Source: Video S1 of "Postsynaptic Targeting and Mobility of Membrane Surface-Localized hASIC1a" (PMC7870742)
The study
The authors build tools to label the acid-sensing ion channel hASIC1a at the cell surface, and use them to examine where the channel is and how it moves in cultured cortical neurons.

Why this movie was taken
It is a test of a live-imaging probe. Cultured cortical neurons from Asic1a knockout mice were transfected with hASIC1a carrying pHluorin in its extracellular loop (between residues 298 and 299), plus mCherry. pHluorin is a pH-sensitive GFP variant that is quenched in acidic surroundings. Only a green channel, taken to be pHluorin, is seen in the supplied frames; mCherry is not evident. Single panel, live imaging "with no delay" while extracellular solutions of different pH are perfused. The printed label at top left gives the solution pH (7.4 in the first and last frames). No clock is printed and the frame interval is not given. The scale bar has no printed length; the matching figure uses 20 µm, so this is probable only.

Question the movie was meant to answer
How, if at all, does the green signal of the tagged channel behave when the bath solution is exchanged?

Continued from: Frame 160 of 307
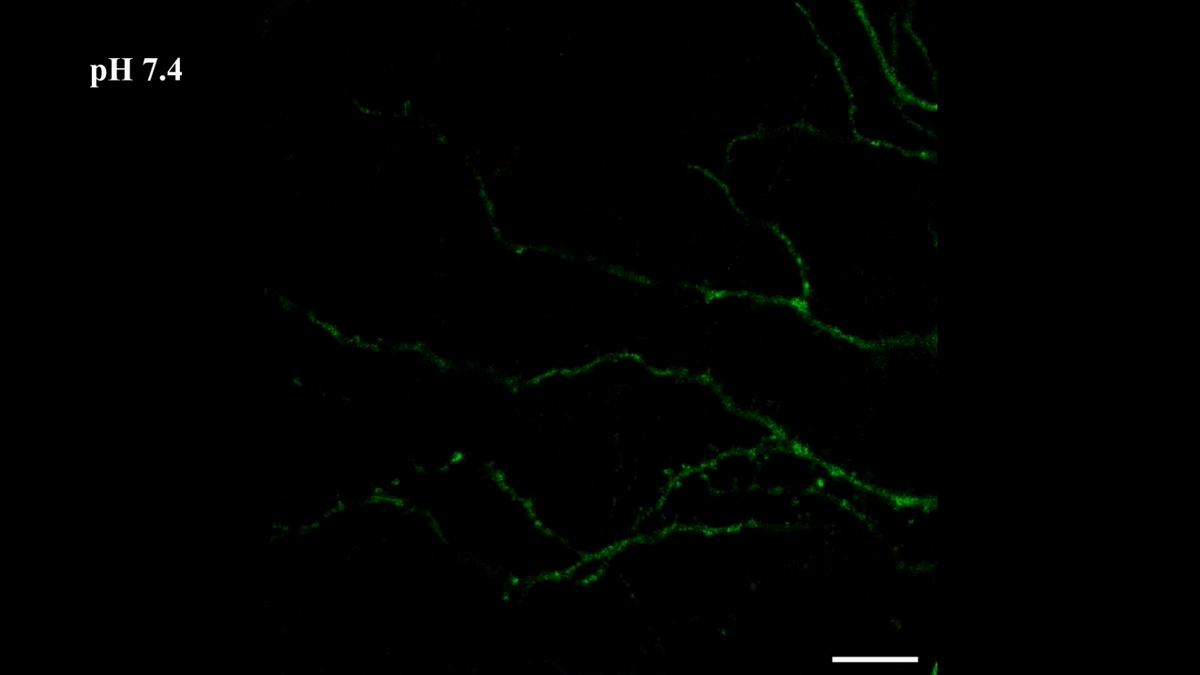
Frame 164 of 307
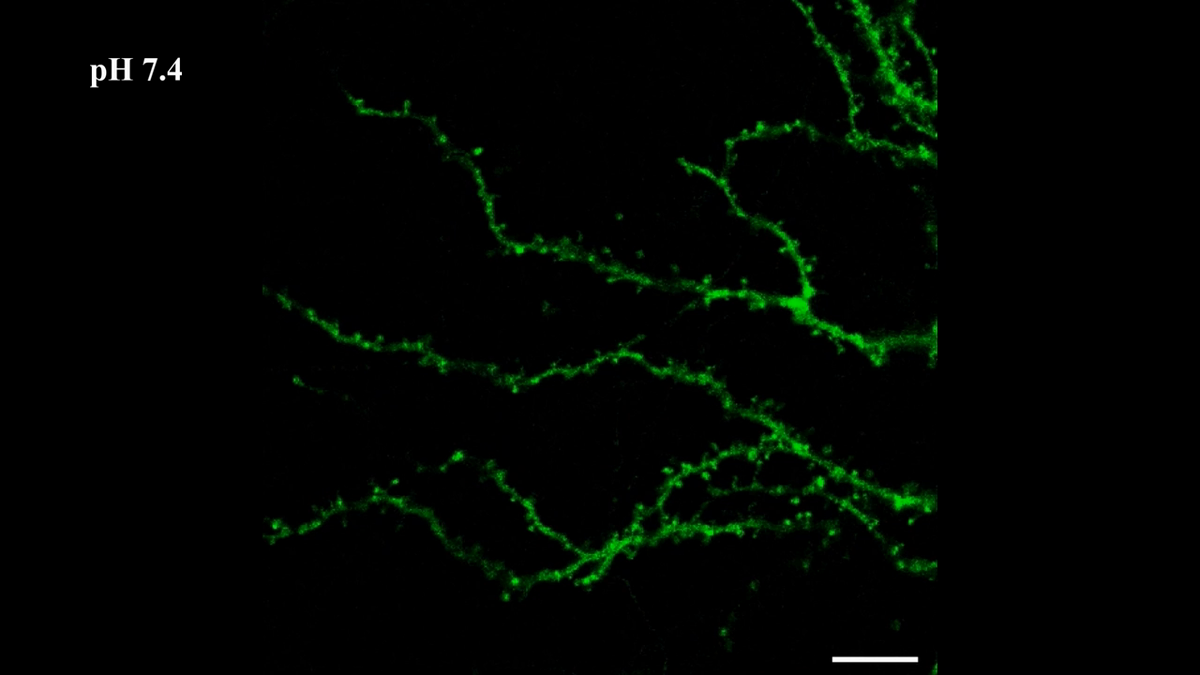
The second washout deprotonates surface pHluorin across the whole dendritic field, so surface channels light up again. Spiny outlines first strengthen along the lower dendrites and begin to return on the middle ones, while the dendrites nearest the upper right edge stay mostly smooth; these then regain dense spines and a broad, rough membrane outline as well.

This lag bears on the earlier choice of explanations. Under a scan artefact alone, the upper dendrites in a later scan should look at least as recovered as the lower ones did in the preceding scan. They do not, so a neutral solution front arriving from the lower side now seems likelier, though perhaps not the sole cause.

Spines reappear on the existing branches, including the cluster at the middle dendrite's branch point. Two acid pulses therefore cause no obvious spine loss or large removal of surface channel, and the speed again favours unquenching over new insertion. The thin processes scarcely brighten, consistent with little surface channel there.

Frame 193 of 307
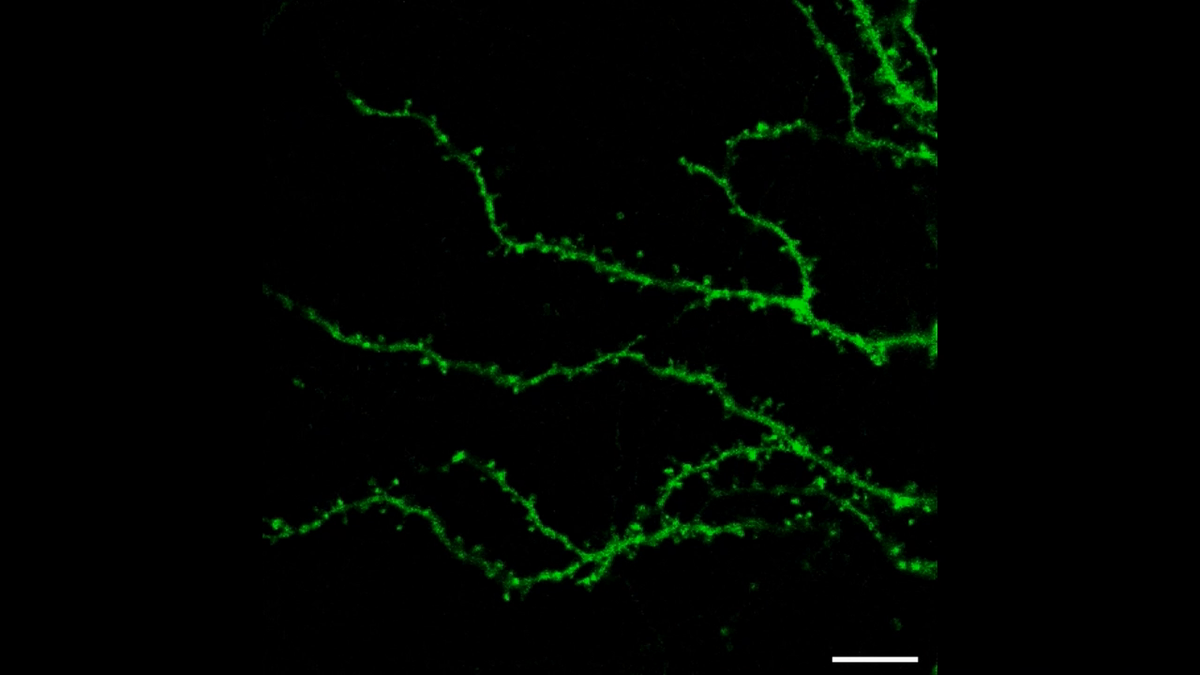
The surface channels rest at pH 7.4 with pHluorin deprotonated. After the washout, their signal quickly reaches a plateau and stays there, with the total almost unchanged, and the same spines persist in every branch. Recovery therefore appears complete, with no sign of slow channel delivery or large net removal after two acid pulses.

The balance between compartments shifts slowly across the interval. Several shafts, especially the lower left dendrite, come to look smoother and more continuous, while some isolated puncta and the thin branch among the lower dendrites weaken. The shift begins well before the pH label goes, so it is not the start of an acid response. Protons would also not strengthen a shaft, and channels moving from spines into shafts would not affect separate branches in this way. A slow focus drift is the better explanation.

The last frame has no label but repeats the image before it, so it carries no new information about the bath. Spines still shine, and no quenching has begun.

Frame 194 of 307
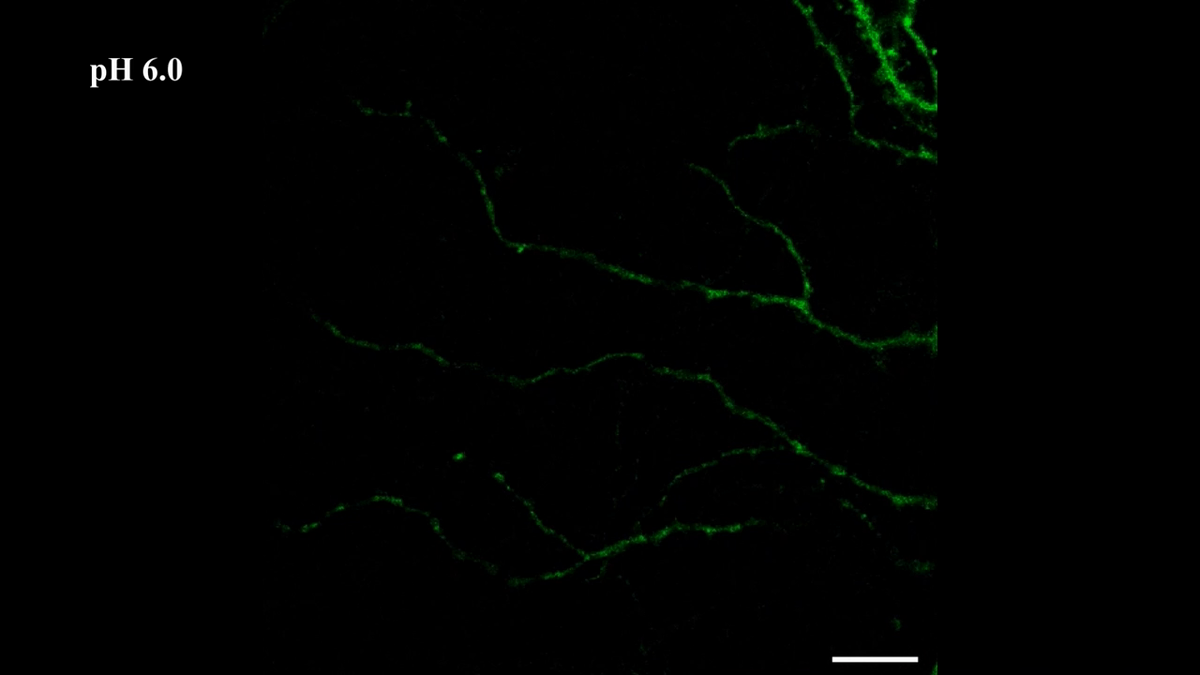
A third acid pulse now protonates surface pHluorin and quenches it within a single scan. Spines vanish from nearly every branch, including the cluster at the middle dendrite's branch point, and shafts shrink to the smooth core.

The thickest dendrites at the upper right stay brighter, with about half of their pre-pulse signal, and keep some rough outline. Acid may still be arriving there, as a front from the lower side or a top-to-bottom scan would predict, or these shafts may simply hold more shielded channel.

The core is continuous in thick shafts but thin and broken toward the dendrite tips, which would fit ER becoming sparser distally. The thin branch among the lower dendrites disappears almost completely, so its channels are probably mostly at the surface. The bright punctum near the tip of the short lower dendrite, which also resisted both earlier pulses, survives again, perhaps as a near-neutral enclosed pool. The surface pool remains acid-accessible after two earlier cycles.

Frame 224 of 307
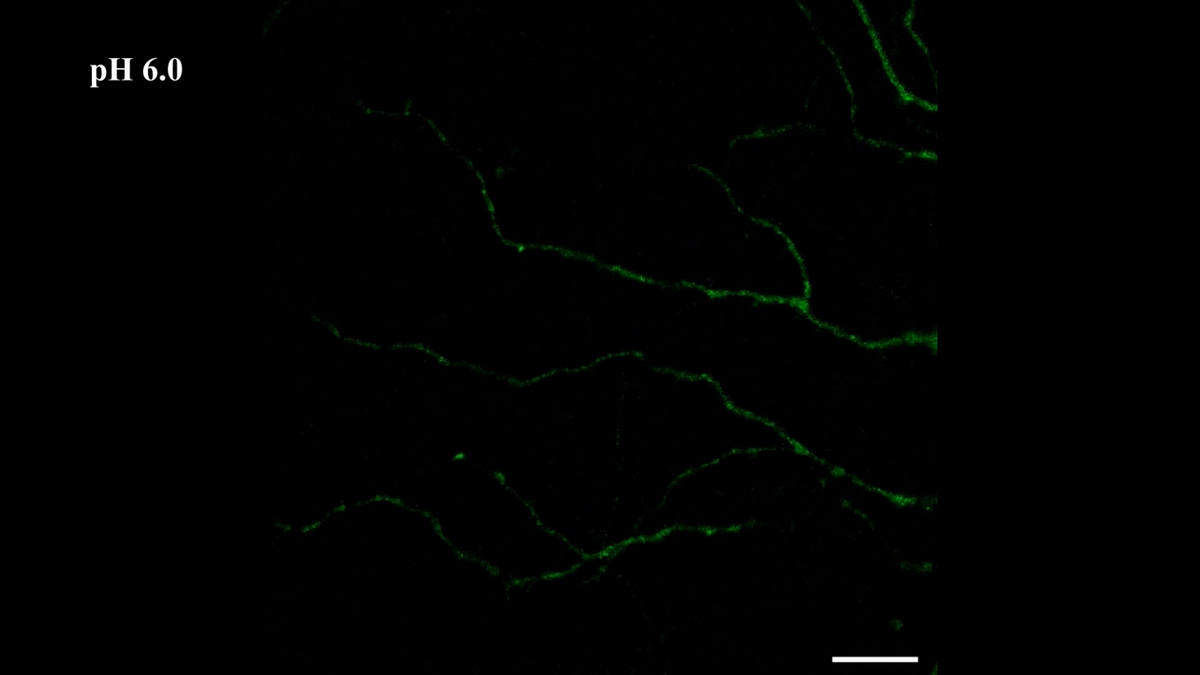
Acid finishes quenching the surface channels, and pHluorin then reports a fairly stable shielded pool for the rest of the pulse. The thick upper-right dendrites, still rough and spiny at the start, shrink to smooth shafts by the very next scan. Acid was therefore still arriving there, although these shafts remain relatively bright and probably also hold more shielded channel. A solution front or scan timing could explain the delay.

After that, spines stay dark and shaft cores fade by about 7%, similar to the first pulse. The shielded, probably ER, lumen thus stays well above pH 6.0; slight internal acidification, bleaching or focus drift could each account for the fade. Some gaps in the lower left core fill in, probably through focus or noise, which weakens my suggestion of sparser distal ER.

The tip punctum and an isolated neighbour persist in place, arguing against rapidly moving carriers. From other work, ASIC1a enters a long-lived desensitized state within hundreds of milliseconds of acidification (PMC7308080), but pHluorin cannot show this.

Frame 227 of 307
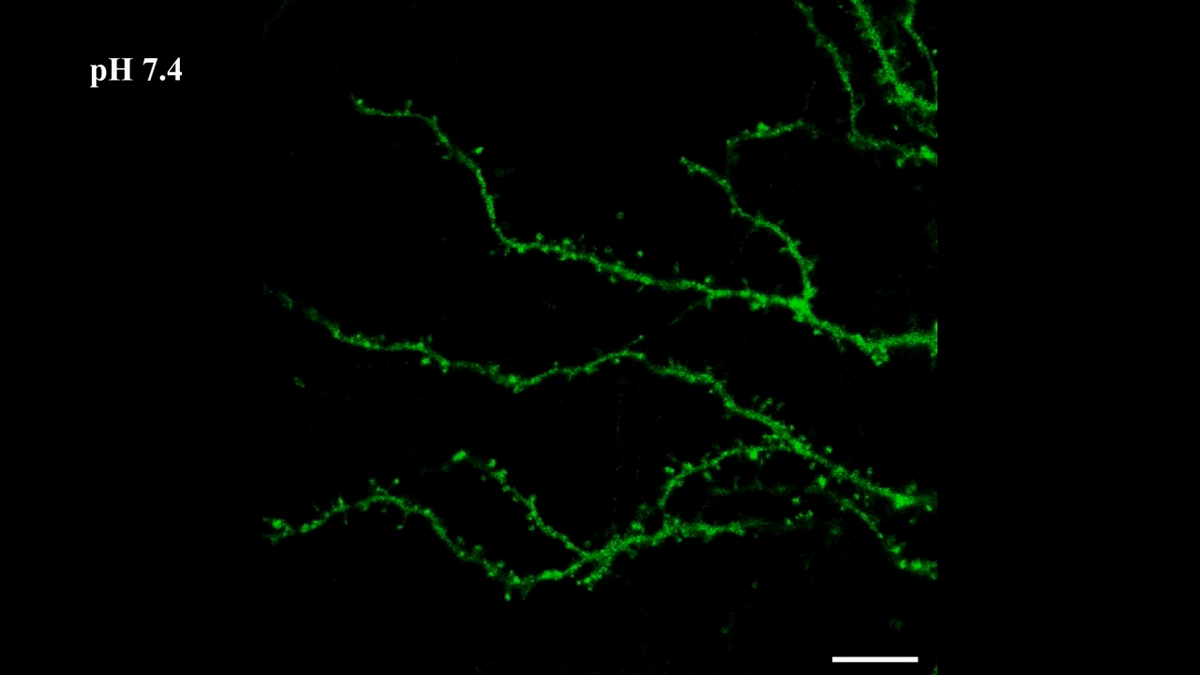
The third washout removes the quenching protons, and pHluorin on surface channels shines again. Lower dendrites regain spines and rough membrane first, to about 60% of full recovery, while the middle dendrite's branch point begins to roughen and the thick upper-right shafts remain smooth. By the next scan all are bright and spiny, though the upper-right shafts are still about a quarter to a third short of full recovery. This graded order again fits a solution front from the lower side, perhaps combined with scan timing.

Existing spines reappear after three acid pulses, so obvious spine loss or large channel removal remains unlikely. The faint branch among the lower dendrites, nearly dark in acid, returns with them, supporting a mostly surface pool there. A fine side process hanging from the shaft above the middle dendrite also reappears after being wholly dark in acid, so at least one fine neurite carries surface channel, unlike the vertical thin process, which hardly responds.

The acid-resistant punctum I called an isolated neighbour now joins the short lower dendrite near its tip, so it probably marks a shielded pool inside that dendrite.

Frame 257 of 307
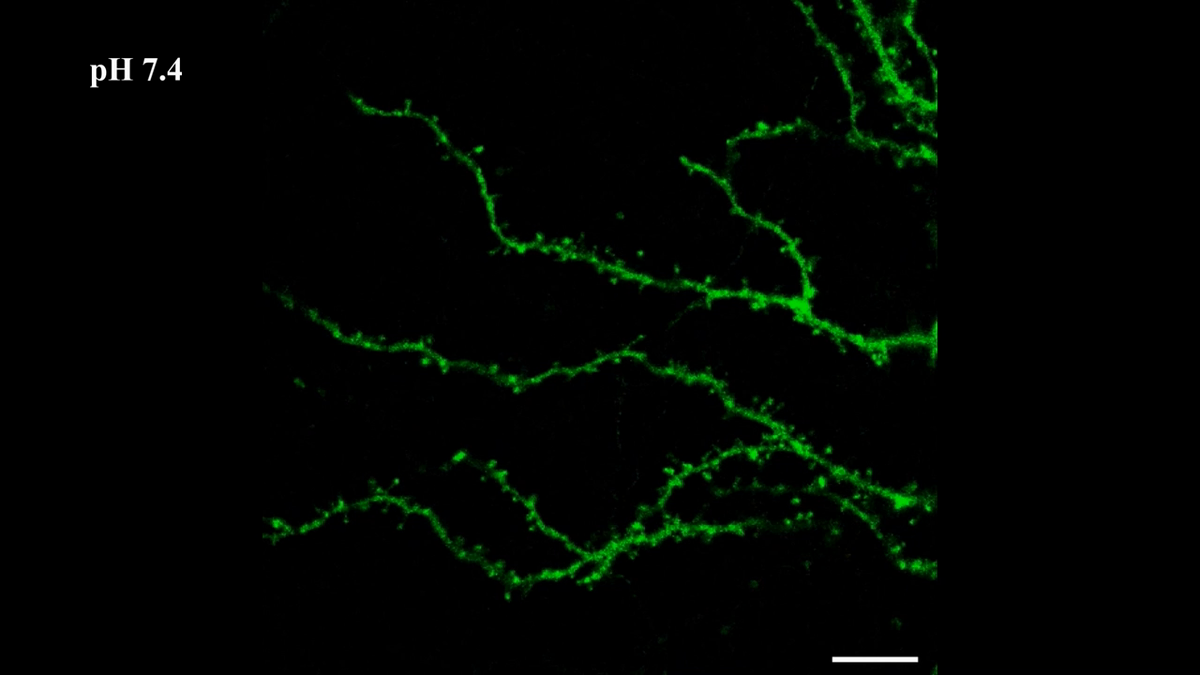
The surface channels complete their return to the resting pH 7.4 state after the third acid pulse, with pHluorin fully deprotonated. The lower dendrites were already near their plateau when this interval began, but the thick upper-right dendrites climb by roughly another quarter over the next couple of scans before levelling off. Proton clearance there was therefore slower. After that the signal stays level, so no slower delivery of new channels adds visibly to the recovery.

The same spines hold their places on every branch, including the cluster at the middle dendrite's branch point and those along the thick upper-right dendrites. Three acid exposures thus cause no obvious spine loss or delayed, large net removal of surface channel, although balanced insertion and endocytosis would be invisible here.

Some shafts and the puncta below the lowest dendrites fade slightly, while very fine processes crossing near the upper branches become a little clearer. These opposite changes fit a slight focus drift, probably with mild bleaching, better than channels moving from dendrites into axons.

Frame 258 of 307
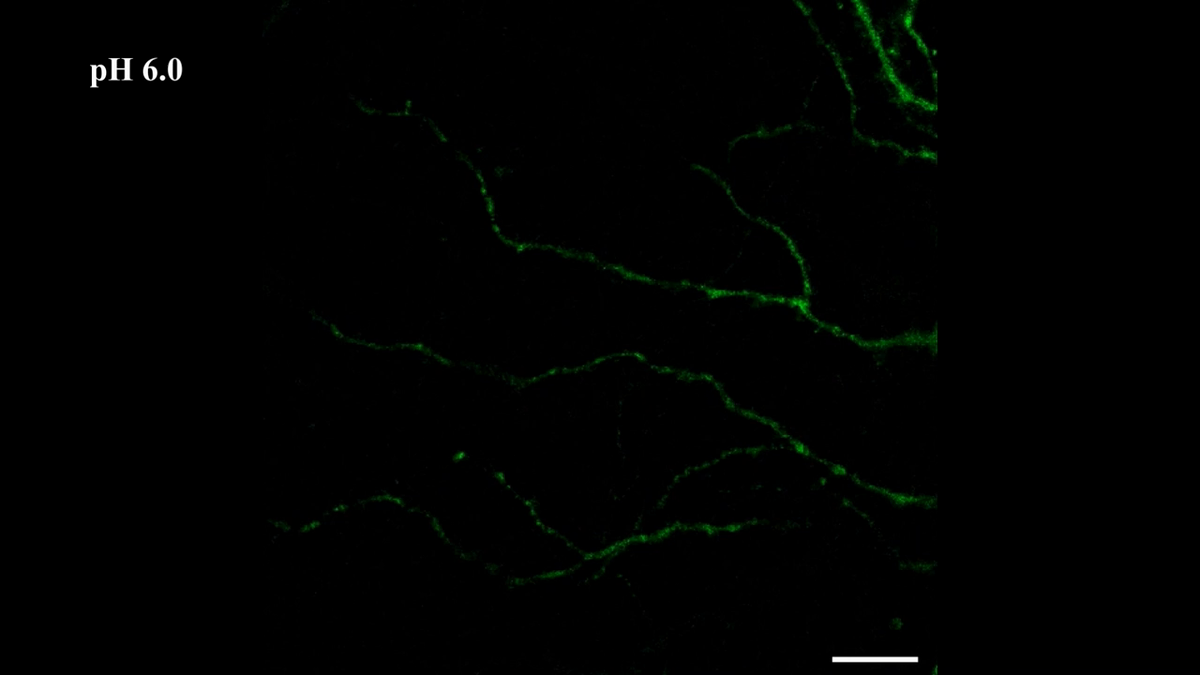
A fourth acid pulse protonates the surface channels, and pHluorin is quenched over most of the field within a single scan. The neurons lose nearly all visible spine heads, including the cluster at the middle dendrite's branch point, while shafts thin to the smooth core. Three earlier cycles have therefore not removed the acid-accessible surface pool.

The remaining signal again probably marks ER channels shielded from the bath. The core is strongest in the thick upper-right shafts, but these are still about 1.6 times as bright as when fully quenched in the previous pulse and keep a rough outline, so part of their signal is surface channel that acid has not yet reached. The core stops short of several dendrite tips, which is compatible with less ER distally, although noise or focus could exaggerate this. The thin branch among the lower dendrites shrinks to sparse fragments, supporting a mostly surface pool there.

A stub near the end of the upper left dendrite and the punctum near the tip of the short lower dendrite resist quenching, as they did in all earlier pulses, and so probably hold stationary, near-neutral enclosed pools. The vertical thin process barely changes, as before.

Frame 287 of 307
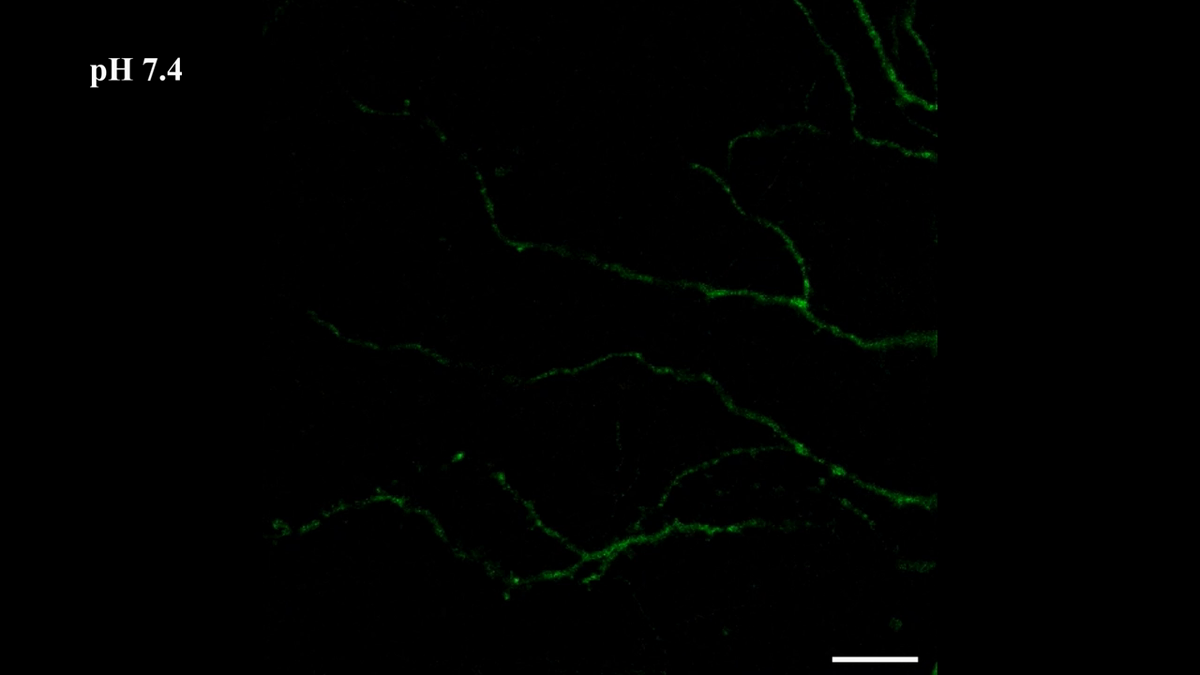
Neutral solution is starting to lift protons off the surface channels, and the lowest dendrites again respond first. pHluorin brightens along the lower left dendrite and the lowest branch junction, to at most about a third of full recovery, where the outline roughens and a few spine heads and side stubs return. The middle dendrite's branch point and the upper-right shafts still show only the smooth core. A solution front from the lower side, scan timing or both could again explain this order.

Through the fourth acid pulse before this, the thick upper-right shafts lost their residual roughness by the next scan, so acid was still arriving there. The stub near the upper left dendrite's end kept its shape and most of its residual signal to the end of the pulse, as did the tip punctum, so both are shielded from the bath rather than slow to equilibrate. The remaining core faded by only about 7%, which fits bleaching or focus. The shielded, probably ER, pool therefore kept its lumen well above pH 6.0 again.

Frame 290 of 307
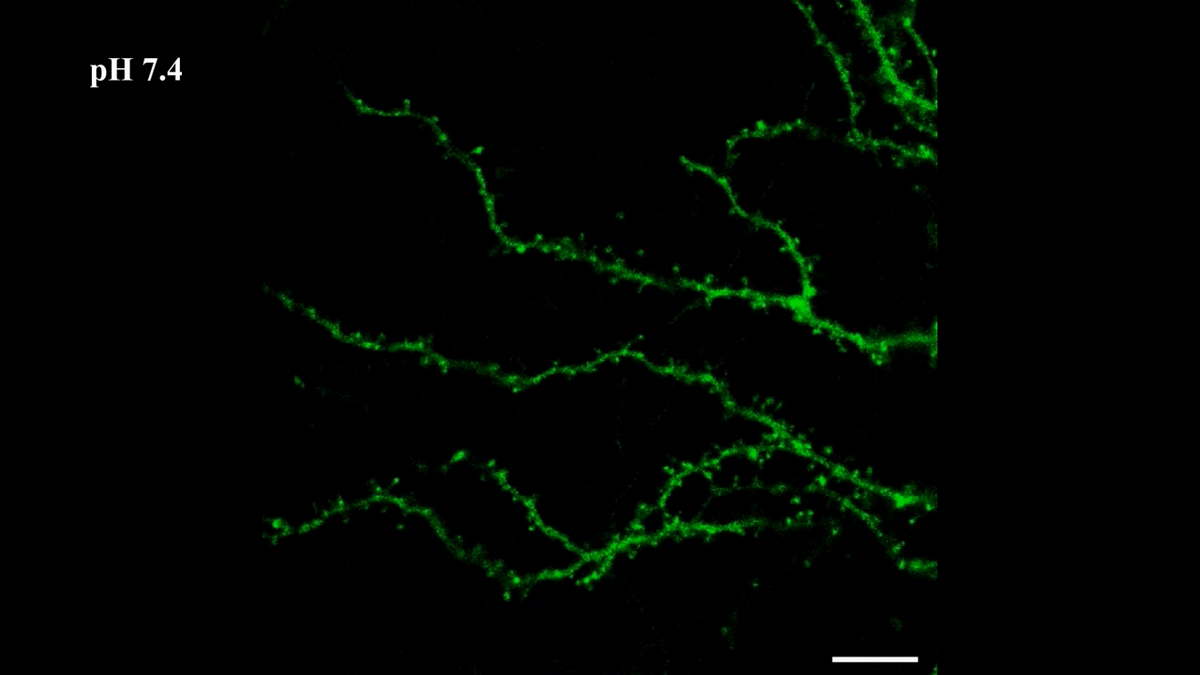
The fourth washout now clears protons from the whole dendritic field, so pHluorin on surface channels is unquenched everywhere. In the first scan the lower dendrites regain most of their spines and rough membrane, reaching about two thirds of full recovery. The middle dendrite's branch point reaches about half, and the thick upper-right dendrites stay smooth, at about a twentieth. In the next scan all of them turn bright and spiny, although the upper-right shafts are still about a fifth short of full recovery.

A top-to-bottom scan alone would not leave the upper-right shafts less recovered in one scan than the lower dendrites were in the scan before, so slower solution arrival or mixing there is the better explanation. The delay therefore reflects local proton clearance rather than a different channel population.

Spines return on existing branches, including the branch-point cluster, as do the faint lower branch and the fine side process above the middle dendrite. Four acid pulses thus leave no obvious spine loss or large removal of surface channel. The vertical thin process again barely responds, consistent with little surface channel there.

